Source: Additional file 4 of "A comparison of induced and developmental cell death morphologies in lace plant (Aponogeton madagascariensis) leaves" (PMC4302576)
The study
The authors expose small pieces of lace plant (Aponogeton madagascariensis) leaf to heat, salt, acid or base at several strengths, film the living cells, and compare their appearance with the developmental programmed cell death that makes the holes in this plant's leaves.

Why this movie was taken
It is one of the heat treatments. The leaf piece, from a window stage leaf, was held in distilled water at 55°C for 10 min, then mounted in distilled water at ambient temperature under a sealed cover slip and filmed. The cells are epidermal cells of the type (NPCD) that does not die during normal hole formation. Single panel, colour DIC light microscopy, no stain or fluorescent marker; green is the natural chlorophyll of chloroplasts, and in untreated leaf pink comes from anthocyanin in the vacuoles of the underlying mesophyll. Playback is about 360× real time, in a video standardised to 1 min, so roughly 6 h in all. No clock, scale bar or labels are visible in the frames supplied.

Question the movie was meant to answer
What, if anything, changes in the cells and their contents in the hours after this heat treatment, when and where?

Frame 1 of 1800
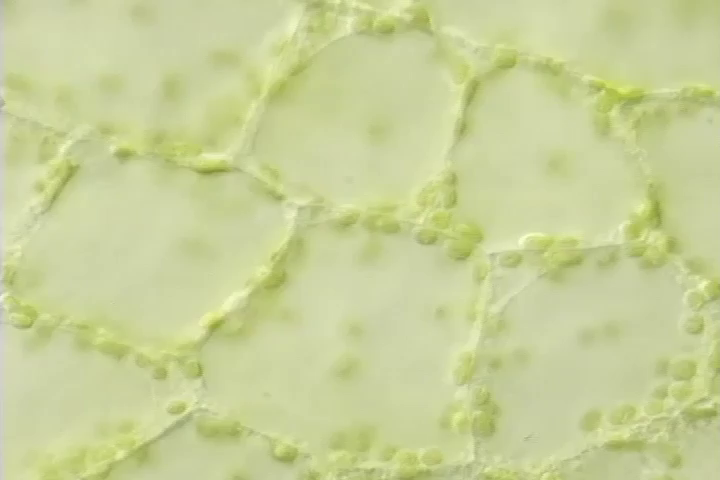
These are living-type leaf epidermal cells, polygonal and joined wall to wall, each normally inflated by one large central vacuole. The vacuole presses a thin layer of cytoplasm against the wall, and that layer carries the chloroplasts; in a healthy cell, actin and myosin keep it streaming, while tonoplast and plasma membrane hold in the solutes that maintain turgor. These NPCD cells survive normal hole formation, so the movie asks whether 10 min at 55°C starts a regulated death programme in them or simply wrecks membranes and proteins at once.

The cells still keep their basic layout: discrete green chloroplasts line the walls and cluster at the junctions, around broad, clear interiors, so chlorophyll has not been lost wholesale. The protoplasts have not collapsed inward, although the cytoplasm looks granular in places and faint curved boundaries cut across a few cell corners. Those could be cytoplasmic strands, or the first local separation of plasma membrane from wall. No pink is evident, which may mean that heat made the mesophyll vacuoles leak their anthocyanin, but that layer may also lie out of focus and there is no pre-treatment frame. Intact outlines do not prove viability; streaming, or its absence, must be judged from later frames.

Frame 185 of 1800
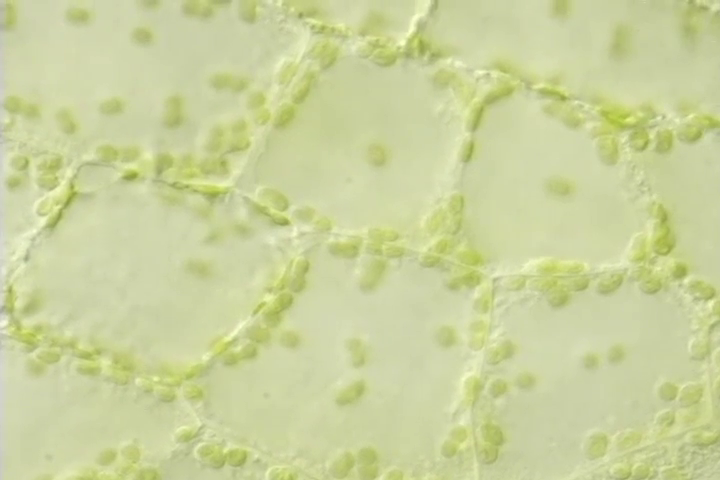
Over roughly the first 37 minutes of filming, the cytoplasm stays still. The same chloroplasts keep their places relative to the walls and to one another, including the pair lying across the lower right cell and the small group in the central cell. Healthy streaming would reshuffle these within minutes, so actin-myosin transport has probably stopped, either because heat denatured its proteins or because ATP supply failed. The chloroplasts do not drift loose either, which suggests they are held in stiffened, perhaps heat-coagulated cytoplasm.

Chloroplasts along the cell faces look sharper and more numerous, but this comes with a gradual focus shift, so it shows neither division nor migration. The same shift clears one corner boundary and fades another, leaving open whether these are strands or detached membrane. The protoplasts show no progressive retraction, and the chloroplasts stay discrete and green. The arrest predates filming, favouring immediate heat injury over a death programme unfolding now.

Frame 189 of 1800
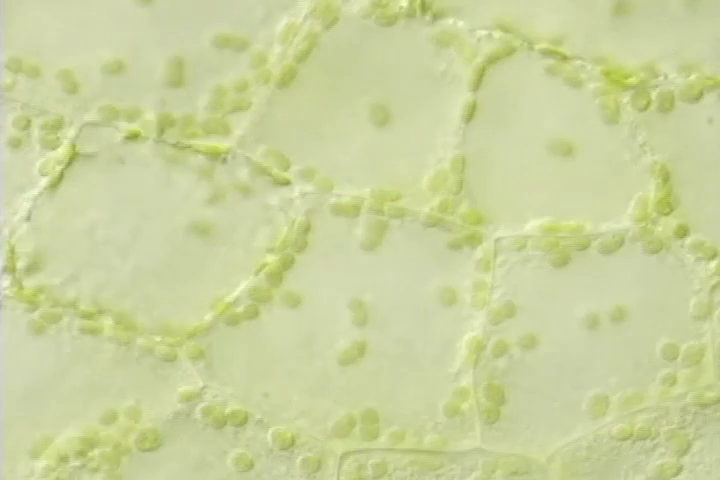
The cells show no biological change over these roughly 48 seconds. The whole tissue moves together in a single step, as when a specimen is repositioned, and the walls keep their shapes and spacing. Each chloroplast keeps its place relative to the walls, including the isolated ones over the cell interiors, so streaming remains stopped. They probably sit in the thin cytoplasm on the upper or lower cell face rather than floating in the vacuole, although such a gentle shift hardly tests how firmly they are held.

The move brings more of the lower neighbouring cells into view, where granular cytoplasm and round, green chloroplasts lie beside sharply defined walls. In the lower right cell, a wrinkled, granular edge runs inside the upper left wall corner. This fits plasma membrane and cytoplasm locally pulled off the wall, but a fold of cytoplasm would look similar. It was already faintly present, so it does not show new shrinkage.

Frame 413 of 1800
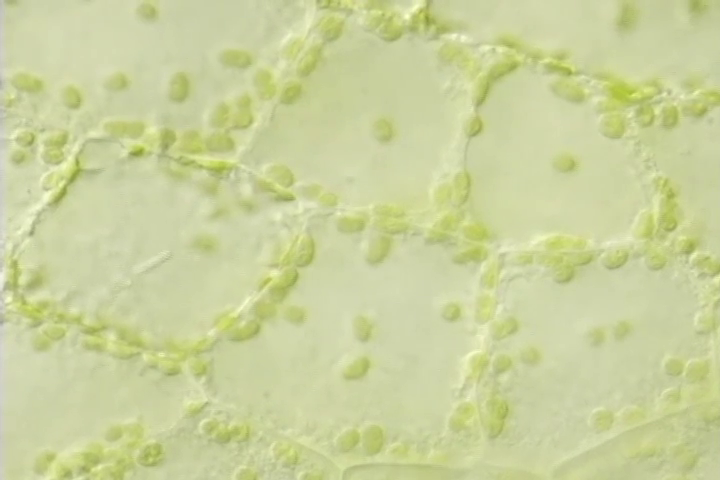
The epidermal cells remain arrested for another 45 minutes or so, with no streaming resuming and no collapse beginning. After allowing for a small drift of the whole tissue, the same chloroplasts hold their stations, including the lower right pair and the central group. Isolated chloroplasts over the two upper cells sharpen in place as focus changes, supporting attachment to a cell face. Chloroplasts stay green and discrete, and the protoplasts do not retract further. So far this looks like persistent injury, with no visible second stage of death.

The only things that move are colourless bodies over the left cell. A small faint rod appears in the second half of the interval and changes its tilt, then a larger, brighter rod appears beside it while the first stays in place. The comb-like stripes on the bright one probably come from movement during video capture, not real banding. These are probably microbes on the leaf or in the mounting water; crystals jostling in the vacuole are less likely but possible. Their motion is not evidence of cytoplasmic activity, because the chloroplasts around them do not move.

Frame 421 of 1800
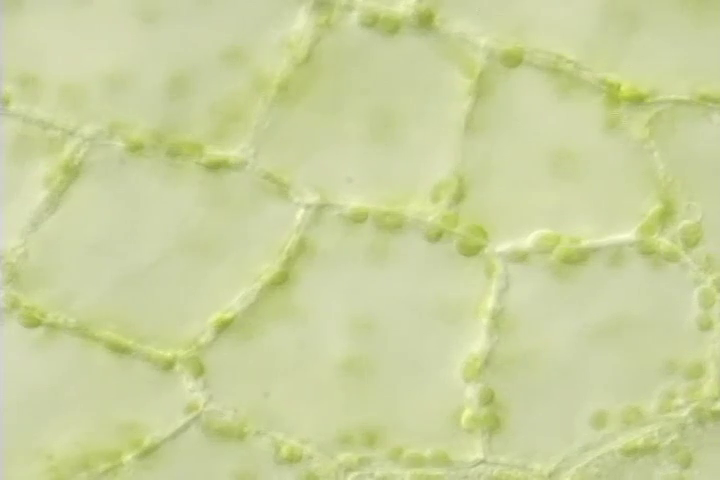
The cells themselves do not visibly change over these roughly 96 seconds. An abrupt focus change within the first 12 seconds gives a view at another depth, and everything then stays still, so the apparent loss of chloroplasts is not bleaching or breakdown.

The new plane shows how the arrested cells are arranged in depth. Chloroplasts along the side walls are now sharp, round and green, while those over the interiors, including the central group, blur in place. This strengthens the view that the isolated ones sit in cytoplasm at a cell face rather than floating at mid-vacuole. The interiors look clear, with no shrunken protoplast hanging inside, so any membrane detachment remains local. The curved boundary in a corner of the far right cell could be such a gap or a cytoplasmic strand.

The rod fades with the same focus change, leaving at most a faint diagonal shadow. It therefore lies near the earlier plane, which fits a surface microbe without proving it, and its disappearance does not show that it swam away.

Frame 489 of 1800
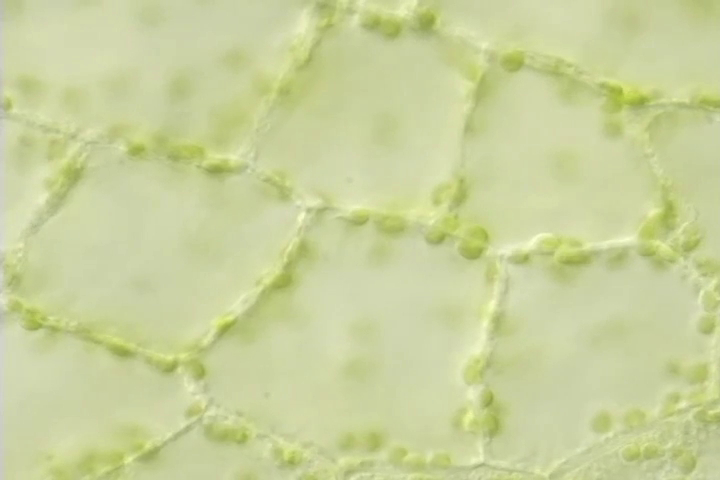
The cells stay arrested for another 14 minutes or so, to about 98 minutes of filming. Each chloroplast keeps its place along the walls, from the large one at the central junction to the row in the lower right cell, and none swells, bursts or pales. Streaming has not resumed, and the protoplasts neither retract further nor collapse, which still fits damage done during or soon after heating better than death advancing in stages.

The one event is outside the cells' own machinery: the rod's diagonal shadow over the left cell gives way within two or three minutes to a compact dark spot, while the surrounding cells hold still and in the same focus. The rod has therefore moved or turned on end, which fits a microbe better than a crystal. Late in the interval a slight focus change sharpens the neighbouring cell at the lower right, where separate round chloroplasts lie in finely granular cytoplasm. That texture is what heat-aggregated protein might look like, but crowded organelles would look similar, and the grains do not visibly stream. The pale ring beside the right-hand junction fades with the same focus change, so it should not be read as a vesicle bursting.

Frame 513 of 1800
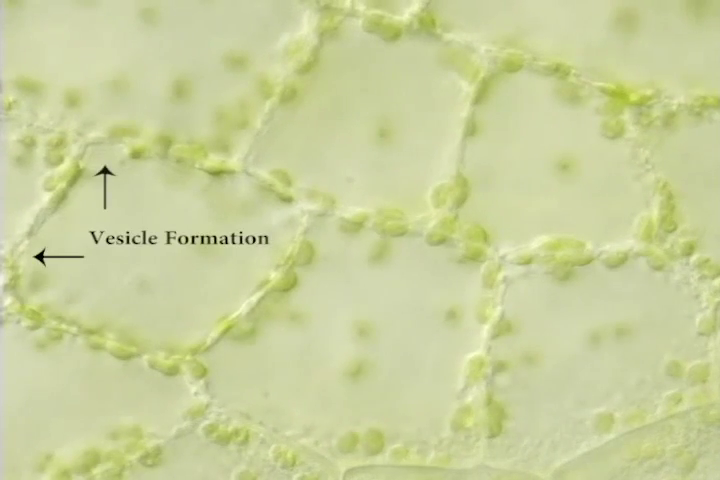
The authors' label marks vesicle formation at the upper left corner and left wall of the left cell, so this peripheral cytoplasm is where they see its membranes rearranging. At the upper corner, a faint curved boundary with a few tiny grains lies just inside the wall. It could be the edge of a vesicle or of a locally detached protoplast. I cannot make out a separate vesicle at either arrow or see one grow. The boundary becomes clearer with a focus change in the first 48 seconds, then stays still for the remaining four minutes.

If vesicles do enlarge here, membrane remodelling would be continuing about 100 minutes into filming, weakening my earlier view that all visible damage was done near the time of heating. That could be a regulated process, or passive blebbing and swelling of injured membranes, which needs no living programme. Elsewhere the chloroplasts only refocus in place, so streaming is still stopped and there is no general collapse.

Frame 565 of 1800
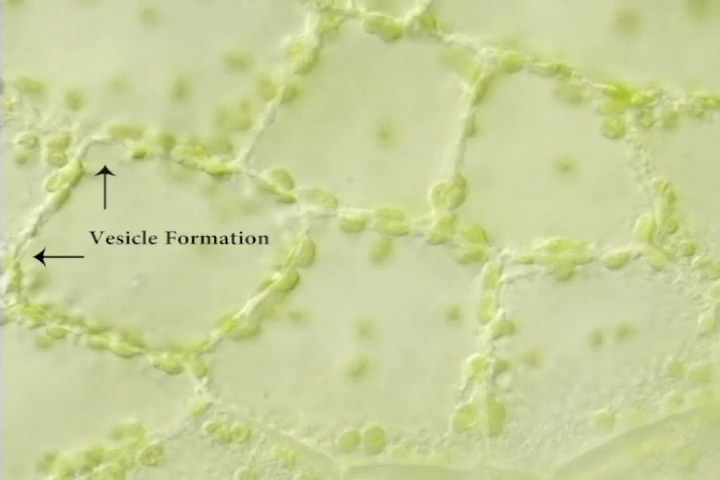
The labelled cell shows no clear growth of vesicles over these ten minutes or so. At its upper corner the thin curved boundary keeps about the same position and span, and along the left wall the lumpy cytoplasm only gains contrast as focus drifts gradually. Any membrane blebbing here is therefore too slow or too small to follow, and the frames cannot separate fresh vesicles from membrane already deformed by heat.

Elsewhere the chloroplasts keep their stations, sharpening in place along the left and lower walls, so streaming is still stopped nearly two hours into filming. The grainier cytoplasm at the lower right comes with the same drift and is not evidence of new protein aggregation. A tiny refractile speck sharpens over the left cell, where a faint shadow already lay; it may be the rod seen earlier or a separate grain, but it is probably not a newly formed vesicle. The protoplasts do not visibly retract or collapse.

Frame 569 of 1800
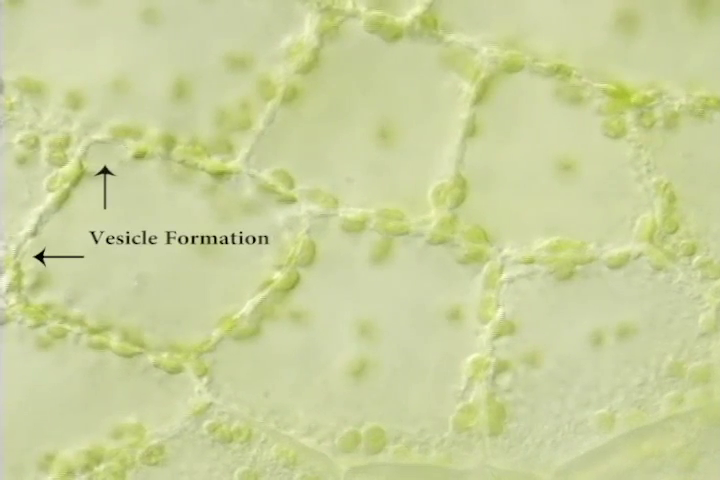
The cells do not visibly change over these roughly 48 seconds. In the labelled cell, the thin curved boundary at the upper corner and the lumpy cytoplasm along the left wall keep their shape and position, so no vesicle swells, pinches off or bursts here. This is too short an interval to rule out slow membrane blebbing, but it does argue against rapid vesicle traffic.

The chloroplasts also stay fixed, both along the walls and over the cell faces. In healthy plant cells, streaming can carry organelles several micrometres per second, so even this brief stillness fits continued arrest of actin-myosin transport. The tiny refractile speck over the left cell holds its place too. It is therefore not swimming or visibly jostling at the moment, and is probably stuck to a surface, though its identity remains unclear.

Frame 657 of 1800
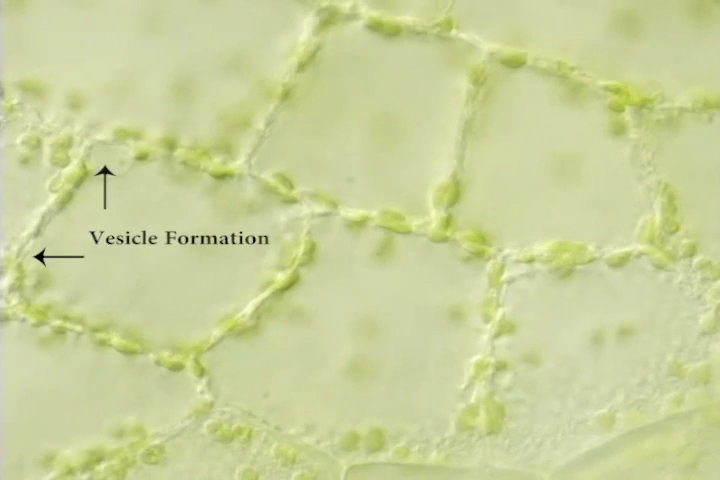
The labelled cell now shows the best candidate yet for a vesicle: a faint, clear, rounded outline at its upper corner, bulging from the wall-side cytoplasm toward the vacuole, beside the nearest chloroplast and enclosing a tiny grain. It emerges after an early focus change and stays there through most of these roughly 18 minutes. During the first 80 minutes or so, only a shallow, almost straight boundary spanned this corner, between the same wall chloroplasts. The clear space has therefore probably swelled inward, by more than half a chloroplast's width, although the new focal plane may exaggerate this. It could be tonoplast or plasma membrane ballooning where heat has weakened its anchoring, with water entering passively. The left-wall site shows no distinct vesicle.

Elsewhere the chloroplasts hold their places to about 131 minutes, so streaming remains stopped. Their slimmer profiles along the walls come with the new focal plane, as does the fading of those over the cell faces, and neither indicates shrinkage or chlorophyll loss. With no general retraction, any membrane deformation remains local and slow, and passive blebbing in heat-killed cells would explain it as well as a regulated programme.

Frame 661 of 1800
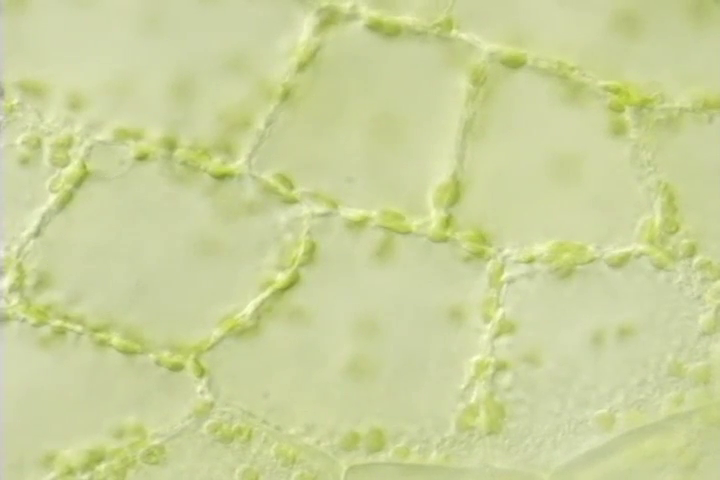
The cells do not visibly change over these roughly 48 seconds. The label has gone, and the upper corner of the left cell can be seen unobstructed: one thin, smooth arc spans it, from the chloroplasts on the left wall to the first chloroplast on the upper wall, enclosing a clear space with a tiny grain inside.

The arc bows toward the vacuole. That fits a membrane ballooning inward, probably tonoplast or plasma membrane lifted by fluid collecting behind it, better than a rounded protoplast shrinking from the corner, although a protoplast still tethered to the walls can also have an inward-curving edge. Neither arc nor grain moves, so nothing shows active inflation over so short a time. At the left-wall site there is at most a narrow, very faint pale sliver against the wall, too indistinct to call a vesicle. The chloroplasts hold their places, so streaming remains stopped.

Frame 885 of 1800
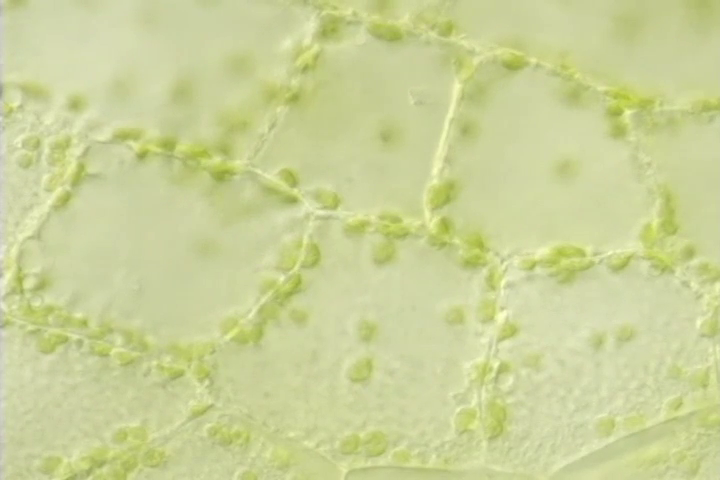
The cells stay arrested to about 177 minutes, but a vesicle now appears to enlarge at the left wall of the left cell, the site the authors labelled. From a narrow, faint sliver at about 133 minutes it rounds up into a clear oval against the wall by about 150 minutes. Its inner margin goes on advancing toward the vacuole, by about half a chloroplast's width in all, before it fades near the end. The advance is smooth and lasts half an hour or more. That fits tonoplast or plasma membrane ballooning as water enters injured cytoplasm, though focus also drifts, and cutting a rounded body at a new depth would widen it too. The corner arc fades in the same interval, which need not mean it burst. Another rounded outline, beside a chloroplast on the left wall of the lower right cell, mainly sharpens in place where a pale body already lay, so it is not clearly new.

Chloroplasts remain green and keep their stations, so streaming has not resumed. The later focus change sharpens the central group and makes the wall between the two upper cells seem to shift; that wall probably slopes through the tissue. No protoplast collapses, so slow, local membrane deformation in heat-killed cells remains the simplest reading, without excluding a regulated process.

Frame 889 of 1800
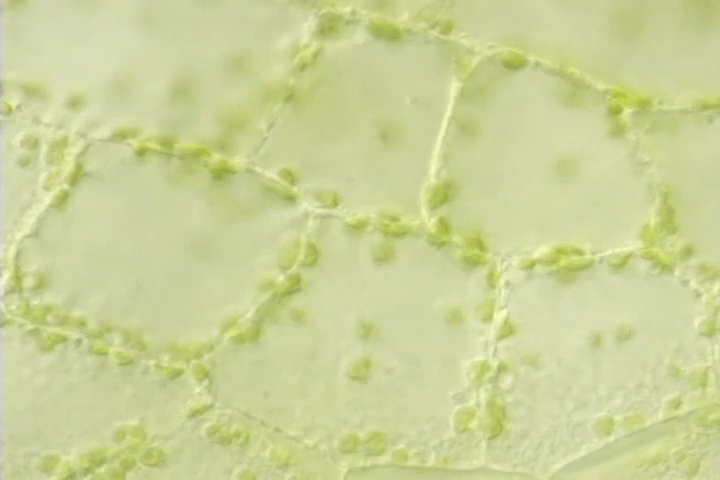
The cells do not visibly change over these roughly 48 seconds. A small focus change accounts for the differences, and it tests the two possible blebs. The rounded outline beside the chloroplast on the left wall of the lower right cell persists, so it is probably a real body with some depth. The one at the left wall of the left cell becomes less distinct without moving. Neither visibly swells, pinches off or bursts, which fits membrane already deformed, or deforming very slowly, better than rapid vesicle traffic, though so short an interval cannot exclude slow growth.

The wall between the two upper cells again seems to shift slightly with the focus, while the chloroplasts beside it stay put, supporting a wall that slopes through the tissue rather than a turgor change. Chloroplasts in the lower left neighbour sharpen in place. Streaming therefore remains stopped, and the protoplasts show no new retraction.

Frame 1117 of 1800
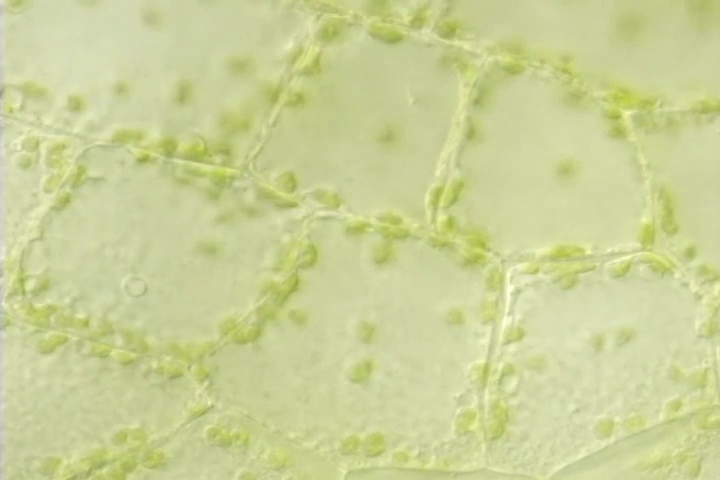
The cells stay arrested to about 223 minutes, while a narrow clear margin begins to show between the left wall and the protoplast of the lower right cell. It first resolves as a thin gap about halfway through these roughly 46 minutes and is a little wider by the end. The chloroplasts behind it barely shift, so this could be early detachment of the plasma membrane, or the drifting focus revealing the edge of an already rounded protoplast. The left cell's upper corner and the central cell's upper left corner also show rounded boundaries close to their walls. The arc that bulged inward at the left cell's corner does not come back into view; it has flattened, opened or left the focal plane.

A small, clear, round outline also appears over the interior of the left cell, faintly in the first half of the interval, then sharpens without moving or clearly enlarging. It sits where the refractile speck lay, so it is probably that same body in a new focus, perhaps a bleb, a grain or the microbe, rather than a newly formed vesicle. Its stillness argues against a freely floating body. The bleb beside the lower right cell's left wall persists. Chloroplasts keep their stations and colour, so streaming is still absent.

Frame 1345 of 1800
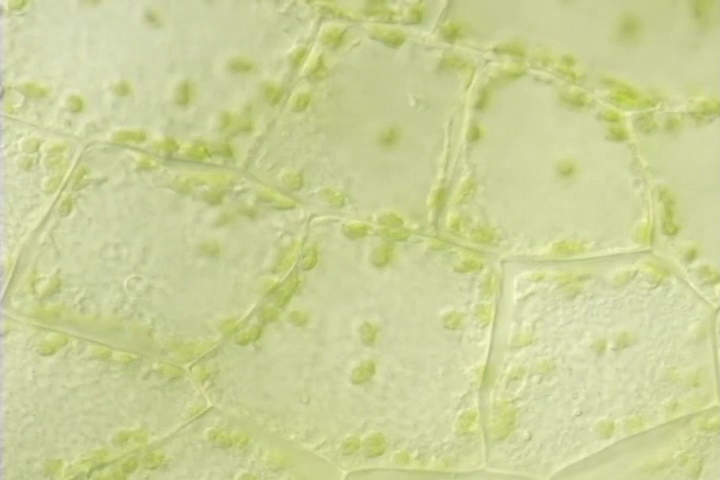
The protoplasts are now pulling away from their walls in at least two cells. In the lower right cell, the wrinkled cytoplasmic edge moves steadily inward from the upper and left walls over these roughly 46 minutes, and a chloroplast behind the left wall goes with it by about half its own width, while the neighbour's chloroplasts above the upper wall stay against it. The left cell's protoplast withdraws from its left wall by a similar distance. In the upper central cell, a chloroplast beside the left wall creeps inward and granular cytoplasm comes into view in front of it. Focus drifts too and may exaggerate the gaps, but the central cell's chloroplasts stay on the wall it shares with the left cell, so focus alone is a poor explanation.

Distilled water should draw water into an intact protoplast, so ordinary osmotic plasmolysis is unlikely. More probably, heat-damaged membranes leaked solutes, turgor was lost and coagulated cytoplasm is slowly contracting; protoplast shrinkage is typical of necrotic plant death, though not exclusive to it.

The ring over the left cell stays put, while the bleb in the lower right cell fades with focus. Chloroplasts over the cell faces remain green and fixed, so streaming is still absent.

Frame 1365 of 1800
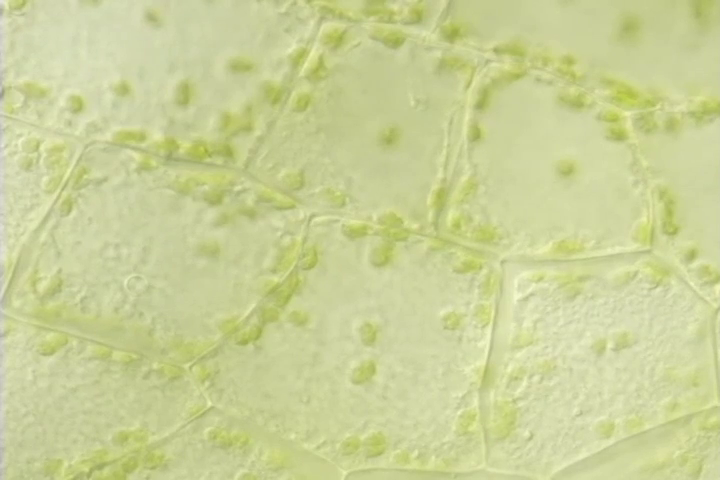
The cells do not visibly change over these roughly four minutes, to about 273 minutes of filming. In the lower right cell, the wrinkled cytoplasmic edge keeps the same clear margin inside the upper and left walls, and the chloroplasts along it move no farther from the wall. The left cell's margin is equally steady. Retraction as slow as I suggested last time would advance too little in four minutes to see, so this neither confirms nor refutes it, but it does rule out abrupt protoplast collapse here.

The ring over the left cell neither grows nor bursts, which fits a static bleb or grain better than an actively filling vesicle. Chloroplasts along the walls and over the cell faces, including the lone one in the upper right cell, remain green and fixed. Streaming is therefore still stopped, as expected if heat disabled the cytoplasm early and any remaining change is slow and passive.

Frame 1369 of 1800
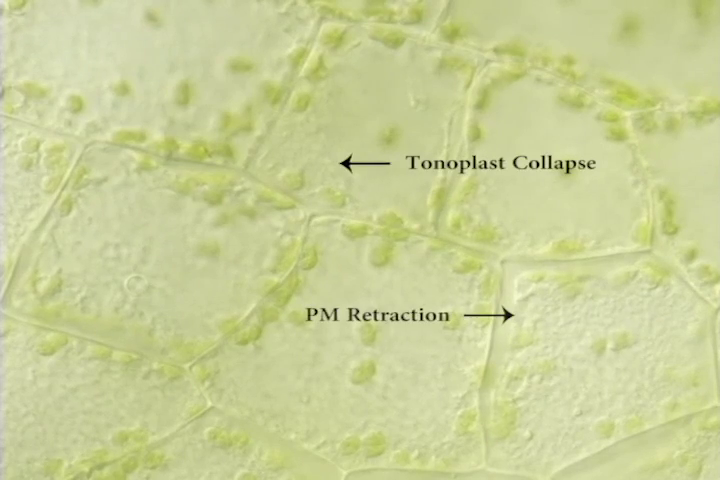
The cells do not visibly change over these roughly 48 seconds, but the authors now label two states of membrane failure. Their "PM retraction" arrow marks the clear margin between the left wall and wrinkled cytoplasm of the lower right cell. This supports reading that edge as plasma membrane pulled off the wall rather than a cytoplasmic fold, though the gap does not widen now.

"Tonoplast collapse" points into the upper central cell, where faintly granular material on the left gives way to a smoother interior. That could be the edge of a vacuole that has lost its shape, with cytoplasm spreading behind it, but I cannot trace a continuous tonoplast or see it give way. In lace plant developmental death, tonoplast rupture releases vacuolar hydrolases before the plasma membrane shrinks. Heat-weakened membranes could fail passively instead, and the labels do not establish the order here. Chloroplasts remain green and fixed, so streaming is still stopped.

